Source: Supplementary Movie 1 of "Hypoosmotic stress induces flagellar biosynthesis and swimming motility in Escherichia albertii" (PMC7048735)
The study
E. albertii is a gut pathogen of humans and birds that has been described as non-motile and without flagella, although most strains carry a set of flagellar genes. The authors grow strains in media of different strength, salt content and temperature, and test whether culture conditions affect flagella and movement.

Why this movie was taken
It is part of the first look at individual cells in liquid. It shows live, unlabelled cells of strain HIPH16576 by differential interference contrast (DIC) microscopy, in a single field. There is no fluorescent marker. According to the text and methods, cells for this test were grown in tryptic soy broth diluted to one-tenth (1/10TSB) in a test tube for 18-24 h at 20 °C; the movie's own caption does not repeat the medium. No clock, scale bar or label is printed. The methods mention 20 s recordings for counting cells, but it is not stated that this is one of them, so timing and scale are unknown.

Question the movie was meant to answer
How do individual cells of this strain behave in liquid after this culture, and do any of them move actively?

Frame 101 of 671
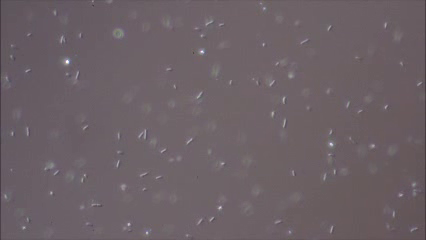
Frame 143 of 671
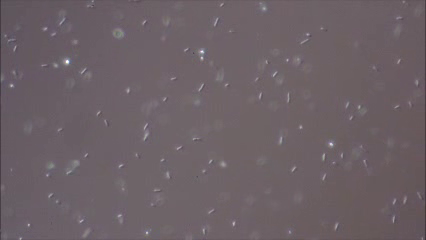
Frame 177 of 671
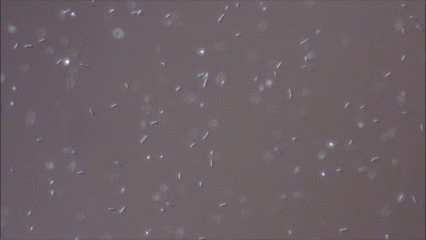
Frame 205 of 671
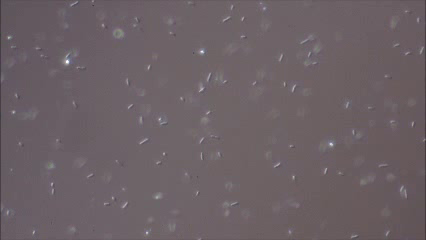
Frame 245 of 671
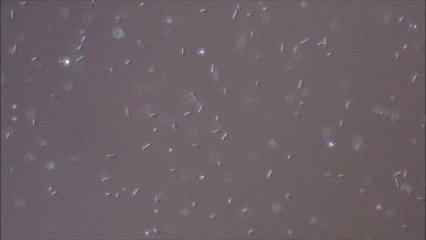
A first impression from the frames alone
An apparently tethered cell revolves, stops for about 300 frames, then revolves again. Seen, per the notes: a rod sweeps round one point about every 25 frames, in one sense. It halts near frame 175, stands end-on and nearly still, and turns steadily again from about frame 483 in mostly the same sense. Known: tethered E. coli motors normally switch direction, and long stops are less usual; brakes, loss of stators or loss of proton motive force can cause them. Inference: one motor may have paused reversibly, or the body may have stuck to the glass and come free. The pause is longer than the revolution period by more than tenfold. This is torque in one cell that drift cannot explain.

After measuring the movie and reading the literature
Glass-anchored bacterium stops rotating, then resumes turning
One bacterium anchored to the glass turns steadily, nearly stops while another cell lies beside it, later tips up on end and stays put, then turns again in its earlier direction, perhaps because its body stuck to the glass and came free.

The cause of this stop cannot be tested here: adhesion, torque and stator number were not measured, and frame rate and scale are unknown. What is seen is one tethered cell with one full stop and restart, plus one slow spell already under way at frame 1.

A bacterium held to glass by a flagellum reports on that motor, because the motor turns the whole body. This cell makes 5.6 turns in frames 37-175 and 4.7 in frames 481-631, clockwise on screen both times, with no counter-step over 10 degrees in 144. A turn takes about 25 frames before and 32 after. The body can be followed through the gap and the pivot moves under one pixel, so it is the same cell.

The gap is not a single end-on stop of 300 frames. The rod first lies flat and turns about 20 times slower than before (183-285). It then moves irregularly, with a back-step, until about 345. It stands on end only from about 351 to 475.

I favour temporary sticking of the body, at about 55%. While upright, it wobbles within about half a pixel, far less than when turning. Pinning on glass and extra tether points are known to cause stalls in such assays. Against this, the wobble exceeds that of a stuck rod, the body moves between its two held poses, and I could not calibrate how far an unpowered cell would swing. Reduced motor torque remains a serious rival, at about 25%, supported by the slow, hesitant turning and slower restart. A stalled rotor that rebinds stators slowly would join the two, and the YcgR brake can stop motors abruptly. An upright body spinning on its own axis would also look still.

A neighbour arrives just as turning fails. But only two of four close encounters go with slowing, something lies that close in 21% of frames, and turning returned nearly 200 frames after this neighbour left. It is not shown to be the trigger.

One-way turning fits the reported lack of chemotaxis genes, but in frames 5-35 the body axis changes by 60 degrees the other way, perhaps by tilting.

The source paper's three figures and the text read describe swimming, not this event, and the supplements opened or searched add nothing. Pausing and resuming of tethered E. coli is known. What is new is one example in E. albertii. Tethering isolated cells of this strain on clean glass would show whether such stops persist.

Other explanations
1. Motor torque lost or reduced and later recovered (stator loss, brake, fall in proton motive force): about 25%. For: slow turning with back-steps at 293-345 with no neighbour touching; slower restart (31.7 against 24.7 frames). Against: long fixed poses; a field-wide power loss is unlikely while other objects keep moving. Untested: stepwise speed recovery, which a few turns at this sampling cannot resolve.
2. Combined: the body is obstructed, stators leave the stalled rotor, and restart waits for rebinding: about 10%. Stator binding is slow at stall and faster once turning (PMC8163892). Untested here.
3. Upright body still spinning about its own axis, so part of the stop is geometric: about 8%, frames 351-475 only. No clear rotation peak remains in x or y, but such spin would not be resolved.
4. New cell, drift or focus change: under 2%.
5. Chemotactic switching: unlikely. 0 of 144 centroid steps in the turning spells go backward by more than 10 degrees, and chemotaxis genes are reported absent. The +60 degree axis change in 5-35 counts mildly against a strict one-way reading.

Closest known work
Nearest: PMC10381017 (opened in passages). E. coli tethered cells show occasional pauses and reversals, more noticeable with several tether points; Ag+ lengthens them. Same: a tethered enterobacterial cell pauses and resumes. Differs: E. coli, deliberate tethering, chemical treatment.
PMC8163892 (opened in passages): Salmonella lacking cheY; stalled rotor metastable, stator binding slow until rotation, pinning invoked. Differs: imposed electrorotation, motors quantified.
PMC6855561 (opened in passages): most spinning P. aeruginosa stop and attach along the body within 5-15 min; no restart in the passages read.
PMC12713396 (opened in passages): YcgR slows or abruptly stops E. coli motors, also in a cheY deletion. Differs: induced protein, bead assay.
PMC9198570 (abstract only): R. sphaeroides one-way motor with locked stops through CheY homologs.
PMC11420993 (opened in passages): eight chemotaxis genes deleted in all E. albertii strains examined there.
PMC7003939 (opened in passages): E. albertii swimming; no match for tether, rotat or paus.
Left as new: only that one E. albertii cell shows such a stop and restart.

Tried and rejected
New arrival: rejected by continuity and pivot.
Neighbour as a sufficient brake: rejected. Of 4 encounters within 11 px, 2 go with slowing (1-15, 177-277) and 2 do not (137-143, 633-665); two more passes within 14 px (515-531 and the approach from 621) did not stop turning.
Earlier report draft said the early slow spell began at the same spot as the late hold: weakened, since only its first frames are close.
'Always one sense': narrowed to the two turning spells, because of the +60 degree axis change in 5-35.
A check's +43 degrees for 251-285 was a tracker swap; the split tracker gives -27.
Hidden rotation in the end-on phase: x and y variance 0.060 and 0.050 px2, no clear peak; weak power near 31-37 frames in mass and x is not distinguishable from noise.
Population sense: 144 of 206 tracks net clockwise, median -0.59 degrees/frame; tracks are not independent cells, so no motor sense is claimed.
Other fixed sites: two inspected were out-of-focus rings or blurs.
Tracker limits: a check merged touching cells at 200-265; a check lost 3 frames and jumped to the neighbour after about 645.

